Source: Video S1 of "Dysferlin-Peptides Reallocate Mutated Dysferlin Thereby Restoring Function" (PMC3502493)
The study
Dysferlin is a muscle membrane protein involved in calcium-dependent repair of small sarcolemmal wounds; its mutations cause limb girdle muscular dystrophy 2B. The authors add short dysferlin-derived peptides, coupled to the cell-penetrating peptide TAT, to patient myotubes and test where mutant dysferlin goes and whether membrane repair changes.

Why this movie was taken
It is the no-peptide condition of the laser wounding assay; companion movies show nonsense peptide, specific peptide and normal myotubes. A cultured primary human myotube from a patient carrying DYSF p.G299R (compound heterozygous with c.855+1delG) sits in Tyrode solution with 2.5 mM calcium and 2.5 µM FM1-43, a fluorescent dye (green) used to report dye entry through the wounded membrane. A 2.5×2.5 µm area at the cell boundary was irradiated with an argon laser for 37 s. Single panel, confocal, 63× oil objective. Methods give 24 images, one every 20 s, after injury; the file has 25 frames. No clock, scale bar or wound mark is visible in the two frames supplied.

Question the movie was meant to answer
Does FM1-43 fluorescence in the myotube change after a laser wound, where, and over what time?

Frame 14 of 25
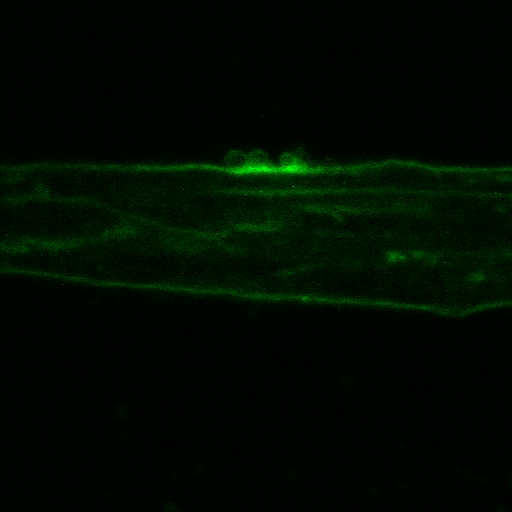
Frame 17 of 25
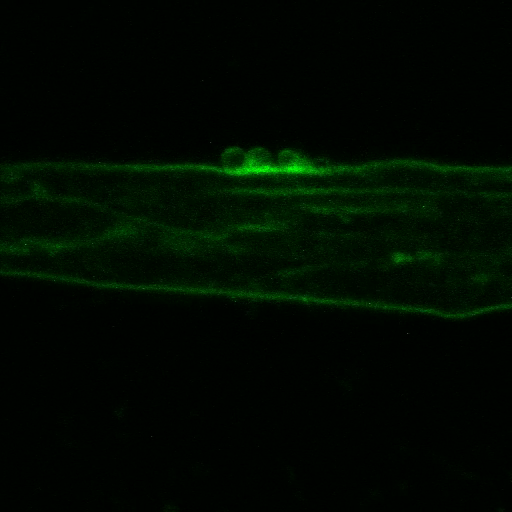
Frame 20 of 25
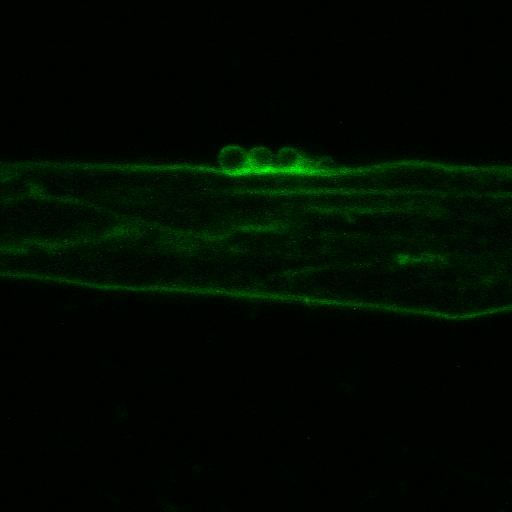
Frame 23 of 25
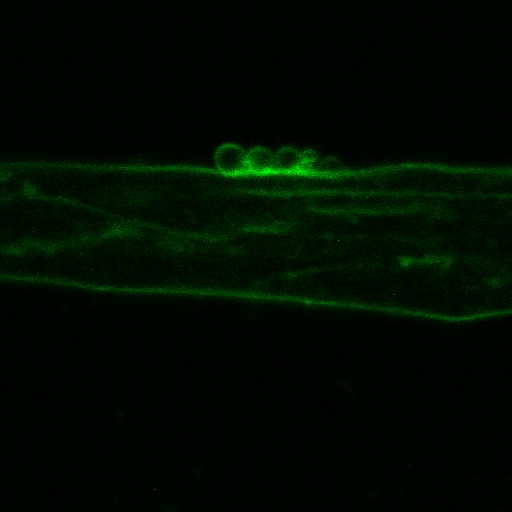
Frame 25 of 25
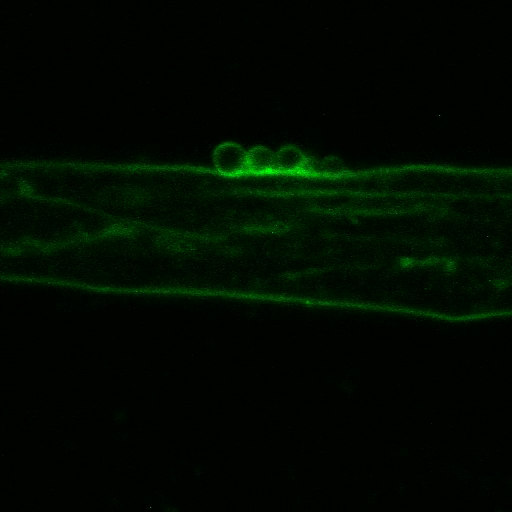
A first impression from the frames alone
One spot beside the wound repeatedly puts out short-lived membrane lobes, possibly at a regular interval. Seen: a small labelled lobe or tuft appears on the same shoulder in frame 14, again in frame 19, and again in frames 23-24, where it moves outward before it is lost. It is absent in the frames between, and the large blebs a few bleb-widths away never retract. Gaps of about 4-5 frames would be about 80-100 s at the stated interval, but three events cannot establish a rhythm. Established: wounded cells can shed damaged membrane, sometimes with ESCRT-III. Inference: membrane may build up in the bright wedge until it is released, so this would be a stage of repeated shedding that works with little dysferlin, beside blebs that are stuck. A reopening tear is less likely because the internal strands do not brighten with each lobe.

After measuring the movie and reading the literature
Membrane lobe flickers beside a muscle cell wound
Beside the laser wound in one patient muscle cell, a small dye-stained scrap of membrane shows up three times and is gone again within one or two images, and this single-plane movie cannot tell whether it is a loose flap drifting through focus or membrane that is pushed out and lost.

What cannot be settled comes first: one optical plane every 20 s cannot separate a flap moving through focus from membrane that is extruded and lost. Neither mechanism is shown.

What is seen is real. In this one dysferlin-mutant myotube the laser wound builds a bright wedge of FM1-43-stained membrane and a row of blebs that only grow. On the right shoulder of the third bleb a small lobe appears three times, weakly in frame 14 and strongly in frames 19 and 23-24. Residual peaks are 48-49 for the strong lobes and 21 for frame 14, against 1.5-5.3 in cell-free background. A strict detector fires in the main movie only at frames 19, 23 and 24, all at this spot.

The spot is not quite empty in between. Under one uniform reference rule, haze stands out in frames 15, 18 and 22 (764-892; four control regions -368 to 281 in those frames). It precedes 2 of 3 lobes, as an object drifting into focus would. In S3, 1 of 3 companion movies, tethered strands sway, vanish and return. I therefore favour a loose flap at about 50%. Several results go against it: no haze before frame 14, none after frame 19, a much weaker first lobe, and a frame-18 haze that does not stand out when the bleb contour is followed. The 5.5% chance figure was computed after seeing the data and is only suggestive.

Repeated shedding (about 27%) is possible but unsupported: 0 of 3 lobes was followed by a visible freed particle, and signal does not clearly fall after frame 19; the fall after frame 24 is about the lobe's own share. Retraction is about 17%. The suggested interval has no support, since 39% of random triples are as regular. Internal strands stay flat, a weak test against a new tear.

The exact behaviour was seen in 0 of 3 other laser movies by eye. With one cell per condition, nothing follows about dysferlin or peptides.

The paper measures influx only; Fig 3A shows this cell to 120 s, before the lobes, and Fig 4 is a different assay. The nearest known work, PMC11398502, describes FM1-43-stained vesicles and filopodia-like structures leaving laser repair scabs in HCT116 cells; PMC7409186 describes persistent loose membrane filaments outside wounded human myotubes. What remains new is a brief, recurring sighting at one site in one patient myotube. A z-stack at 1-2 s per frame would decide.

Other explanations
1) Repeated extrusion and shedding (first reader): about 27%. For: FM1-43-stained vesicles leave repair scabs (PMC11398502); no haze remains in frame 20 after lobe 19, as release would give; right-cluster sum drops 179 to 172 thousand after frame 24; shoulder base slips 127 to 122 over frames 22-25, mirror base 146 to 144. Against: 0 of 3 lobes was followed by a visible freed particle; no clear loss after lobe 19 (166 to 165 thousand); the drop after 24 is about the lobe's own signal. 20 s sampling could miss release, so absence of a particle is weak evidence.
2) Brief protrusion that retracts or changes shape: about 17%. For: no debris; haze before a lobe could be growth out of plane. Against: neighbouring blebs only grow. Not separable from 1 here.
3) Passing free particle: about 4%. Same shoulder 3 of 3 times, apparently continuous with it. A free particle occurs in S3 frame 18, far from the wound.
4) Compression, drift, saturation or whole-field focus: about 2%. Neighbouring blebs unchanged in those frames; cell-free controls low.
Separate claims: rhythm not supported (39%). Reopening tear: internal strand band flat, 51.0, 50.5 (frames 18-19), 50.3, 49.7, 49.3 (22-24); weak test because strands were already stained.

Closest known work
Nearest: PMC11398502 (opened, passages): HCT116 cells, laser ablation, 2.5 µM FM1-43, 63x confocal; a stained scab forms, stained vesicles are shed over the next 5 min while the scab dims, annexin A2-positive filopodia-like structures sometimes emerge before shedding. Same: dye, wound type, stained membrane outside the wound. Differs: cell type, dysferlin not studied; here release is not seen and the wedge does not steadily dim.
PMC7409186 (opened): human LHCN myotubes; external cap is a tangle of sarcolemma extensions, FM1-43 filaments are seen at random in repair assays, cap persists tens of minutes. Same: loose membrane outside a wounded human myotube. Differs: healthy or annexin A6-deficient; no recurrent lobe in the passages read.
PMC8877144 (opened): sarcolemma fragments outside laser-wounded human myotubes, by CLEM.
PMC3274833 (opened): same assay, dysferlin-deficient immortalised myotubes; influx only.
Opened without relevant content: PMC6639303. Abstract only: PMC5031802, PMC6491720.
Left as new: brief reappearance at one spot beside non-detaching blebs, in 1 dysferlin-mutant myotube.

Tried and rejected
Rhythm test (39% of random triples as regular; rejected). Step loss of signal as a sign of shedding: absent after 19, not diagnostic after 24. Haze as proof of a flap: rerun with uniform references, four control regions and a contour-following band; holds before 2 of 3 lobes, fails before frame 14 and after 19, and frame 18 fails the contour band, so the flap was lowered from 60% to 50%. Earlier haze measures used hand-picked references: in a check, z was also raised in frames 20 and 21 (5.3, 3.5), in a check frame 21 (585), which bleb growth may explain. Transient detector in S2-S4: S2 hits are drift, S4 hits noise. First crop missed the blebs, redone. First script failed on an import.

